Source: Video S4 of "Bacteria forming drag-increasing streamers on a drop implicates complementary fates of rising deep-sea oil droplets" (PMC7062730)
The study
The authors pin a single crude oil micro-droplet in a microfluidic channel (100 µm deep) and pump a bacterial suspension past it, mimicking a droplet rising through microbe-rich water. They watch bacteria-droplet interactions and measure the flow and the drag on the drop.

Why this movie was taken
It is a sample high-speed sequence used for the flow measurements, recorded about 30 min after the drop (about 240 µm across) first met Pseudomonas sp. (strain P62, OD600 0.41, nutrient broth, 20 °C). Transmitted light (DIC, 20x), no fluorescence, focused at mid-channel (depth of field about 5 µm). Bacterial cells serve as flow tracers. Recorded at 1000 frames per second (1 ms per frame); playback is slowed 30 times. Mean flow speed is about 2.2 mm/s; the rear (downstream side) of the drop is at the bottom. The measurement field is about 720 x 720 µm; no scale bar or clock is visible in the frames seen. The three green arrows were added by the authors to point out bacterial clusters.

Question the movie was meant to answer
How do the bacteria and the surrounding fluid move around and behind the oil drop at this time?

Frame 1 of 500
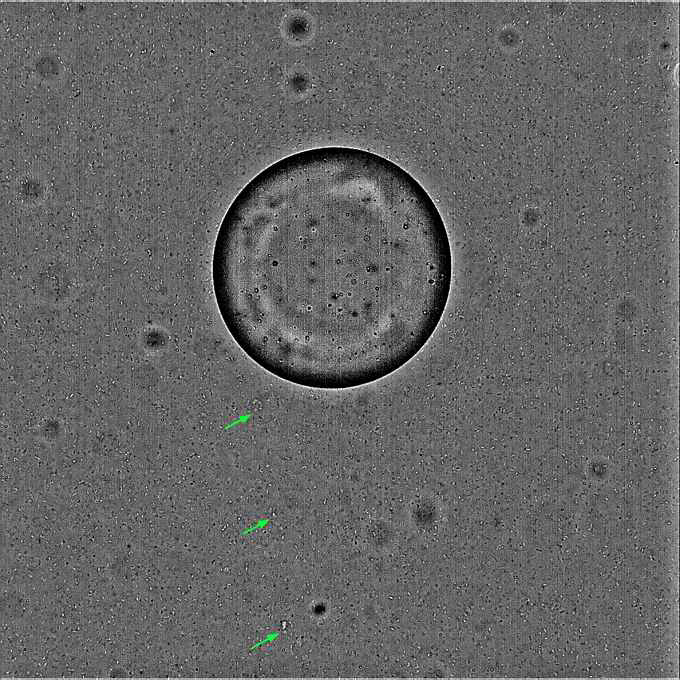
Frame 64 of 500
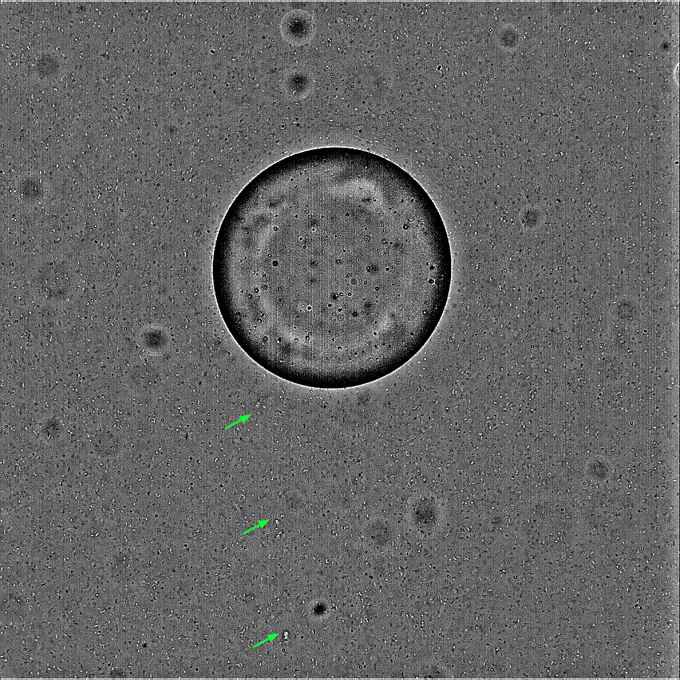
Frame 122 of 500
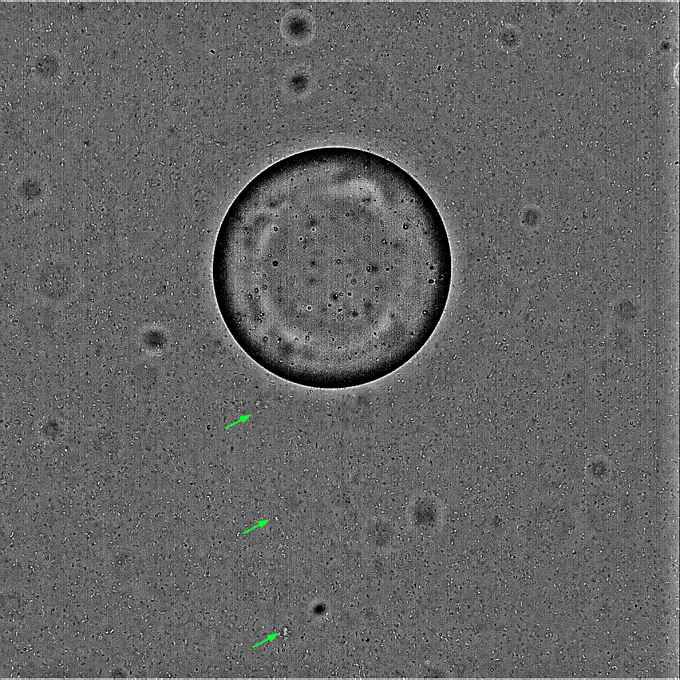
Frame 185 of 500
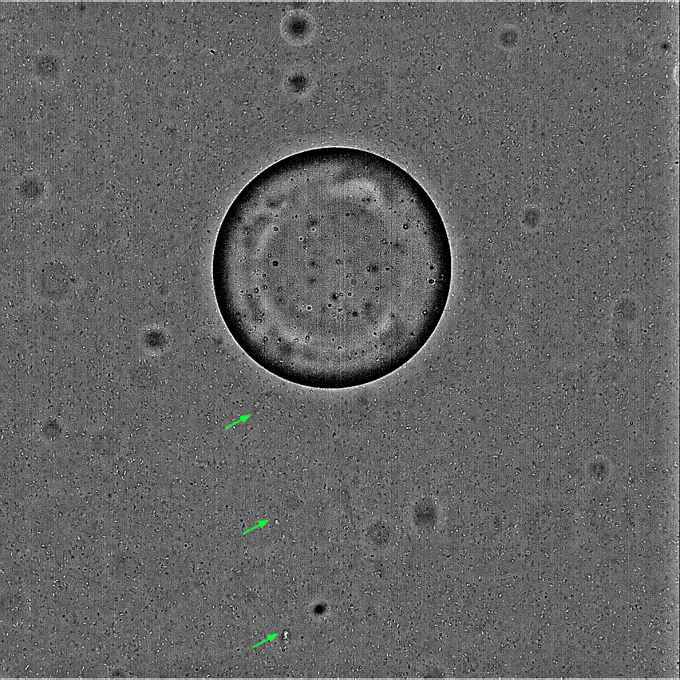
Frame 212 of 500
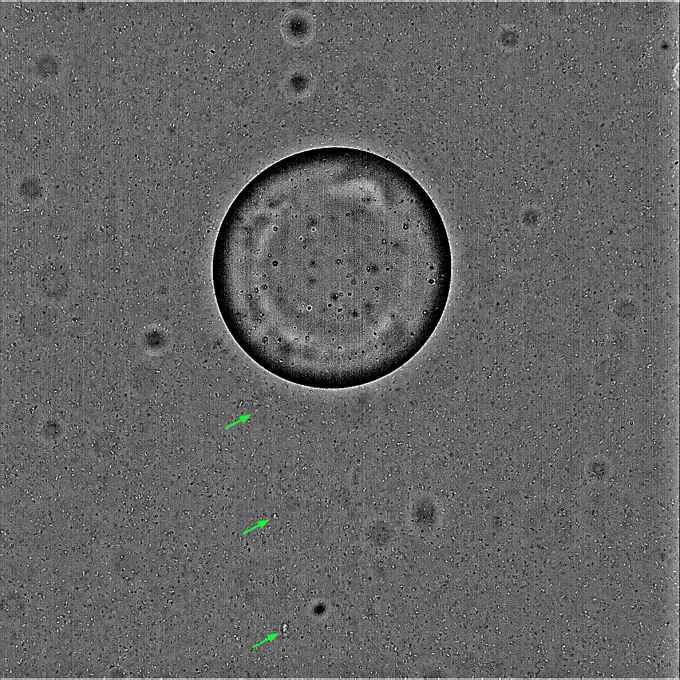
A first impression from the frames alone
Clusters held behind the drop recoil upstream each time the flow dips: a compliant, reversible tether. Seen: the three clusters stay near their markers for half a second while free cells travel about 155 µm in the first 63 ms alone. Tracking in the notes has the farthest cluster retreating toward the drop by about 8-10 µm in each of four flow dips, then re-extending, although the fluid never reverses. Displacement is largest for the farthest cluster and smallest for the nearest. Established: free cells cannot move upstream at about 0.35 mm/s, and at this scale inertia is negligible, so stored tension must pull them. Inference: an elastic, transparent EPS thread anchored on the drop links them. Repeated return to a balance length fits an elastic thread better than an oil filament, whose interfacial tension would tend to retract or break it.

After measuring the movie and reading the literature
Bacterial threads behind oil drop recoil like springs
Clumps of bacteria trailing one oil drop on invisible threads spring about 2 to 11 micrometres back toward the drop each time the pumped flow slackens, although the water never flows backward, and they end slightly farther downstream than they began.

What was not and cannot be tested here comes first: no stain, enzyme, killed cells or second drop, and no flow measured without the thread in place. Cause and material are therefore inferred.

The threads are too thin and clear to see; the cells they carry show them. In a temporal deviation map free cells draw streamlines while bright spots mark one row from the drop's lower left and a second, shorter row to its right. Kymographs show these spots holding station while free cells stream past, and moving toward the drop together four times.

The movements follow the pump. Bulk flow falls from about 2 to about 1 px/ms every 106-112 ms and never reverses. All seven reported bodies recoil in all four dips: about 3.8 µm for the nearest marked cluster, 6.8 for the middle, 9.9 for the farthest, 2-4 µm on the second streamer. Tracking without any template agrees. Fixed specks and drop edges stay within 0.1 px, and random places give no signal. The observation stands.

The interpretation stands in part. A body moving upstream through water that still flows downstream must be pulled, so something bears tension. C1-C3 spacing shortens in four of four dips, but E-C2 does not and D1-D3 hardly does, so stretch is not uniform, and straightening or anchor sliding may contribute. Seven of seven bodies end 1.5-4.8 px downstream: creep or slip, not return to one balance length.

A simple spring in viscous fluid predicts that gain over lag equals local relative flow. It does within 20% in seven of seven bodies when flow beside the thread is used, but in only two or three of seven with the mirror side of the wake. Drag-limited recoil with little internal loss is thus a fair inference, not a result, and the lags shift when the drift term is left out.

The source paper already says the clusters of this movie oscillate in the flow, calls the threads EPS and elastic, reports a pump pulse near 10 Hz, and marks both filaments in Fig S2. It uses steady, time-averaged flow; I did not find recoil measured or joined to the pulse. Nearest elsewhere is PMC4997318, where Pseudomonas streamers on pillars recoil when flow is cut, and creep. What remains new is the millisecond measurement on young threads behind an oil drop: a new case of a known behaviour. No other movie can test it.

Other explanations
Vibration, stage or compression artefact (<1%): specks and drop edges stay put.
Clusters stuck to a wall (about 2%): graded, synchronised upstream motion in 7 of 7 bodies. For a wall: none found.
Drop movement or deformation as main cause (about 2%): edges move <=0.1 px against 2-10 px.
Swimming (<1%): supplement Table S1 gives mean P62 swimming of 4-22 µm/s against upstream speeds of 240-650 µm/s, synchronised.
Straightening of a bent thread instead of stretching (about 20% as a substantial part): for, E-C2 does not shorten and C3 shifts sideways 1.5-2.2 px, more than its slant gives; against, C1-C3 and C2-C3 spacing shortens in 4 of 4 dips. Thread shape is invisible, so untested.
Anchor sliding on the oil interface (about 25% as a contributor): for, C1 nearest the drop already recoils 3.4-4.1 µm, the second streamer moves almost as a block (D1-D3 shortening 0-0.6 px), and positions drift downstream; against as sole cause, the C1-C3 shortening.
Oil filament (about 3%): inference only; its tension would not grow with length. Not excluded by any stain.

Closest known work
Nearest: PMC4997318 (opened): Pseudomonas fluorescens streamers on pillars; Fig 8 caption reports stretching and relaxation as flow rate is raised then lowered, text reports elastic recoil when flow is stopped, and creep. Same: recoil on reduced flow, elastic plus creep. Differs: solid pillars, floc-made streamers. Left as new: recoil at the pump-pulse time scale on a thread behind an oil drop about 30 min after exposure, with a 15-43 ms lag compared with local flow in 7 bodies.
PMC4538384 (opened): flocs show recoverable strain up to about 200% before full wetting, and viscous response later.
PMC6760120 (opened): same group's platform paper; flow map with two trailing transparent EPS streamers and trapped bacteria; no recoil in the passages found.
PMC8526168 (opened): streamer simulation; quotes measured biofilm relaxation of about 1100 s and about 0.01 s in its model; a material time, not this lag.
PMC10710452 (opened): only cites a streamer rheology platform (Savorana et al. 2022, Soft Matter), which I did not open and which may overlap.
PMC7062730 (opened): source.

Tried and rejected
First ridge tracking failed on C3 and jumped on F and C2b. Guided tracking borrowed C2's shape, so it was repeated with no guide and agreed. C2b dropped (16% of frames at band edge); D2 dropped (no-recoil model scored higher, 16.4 against 10.7). First local-flow map was too coarse, redone at equal bulk travel. Rejected: instant following of flow (C2 R2 0.47 against 0.99 with a lag); purely elastic without drift (7 of 7 end downstream); uniform stretch along the thread (E-C2 does not shorten). My earlier statement that a single balance-free lag fits was too strong: lags depend on the drift term. No stiffness given, thread radius unknown.

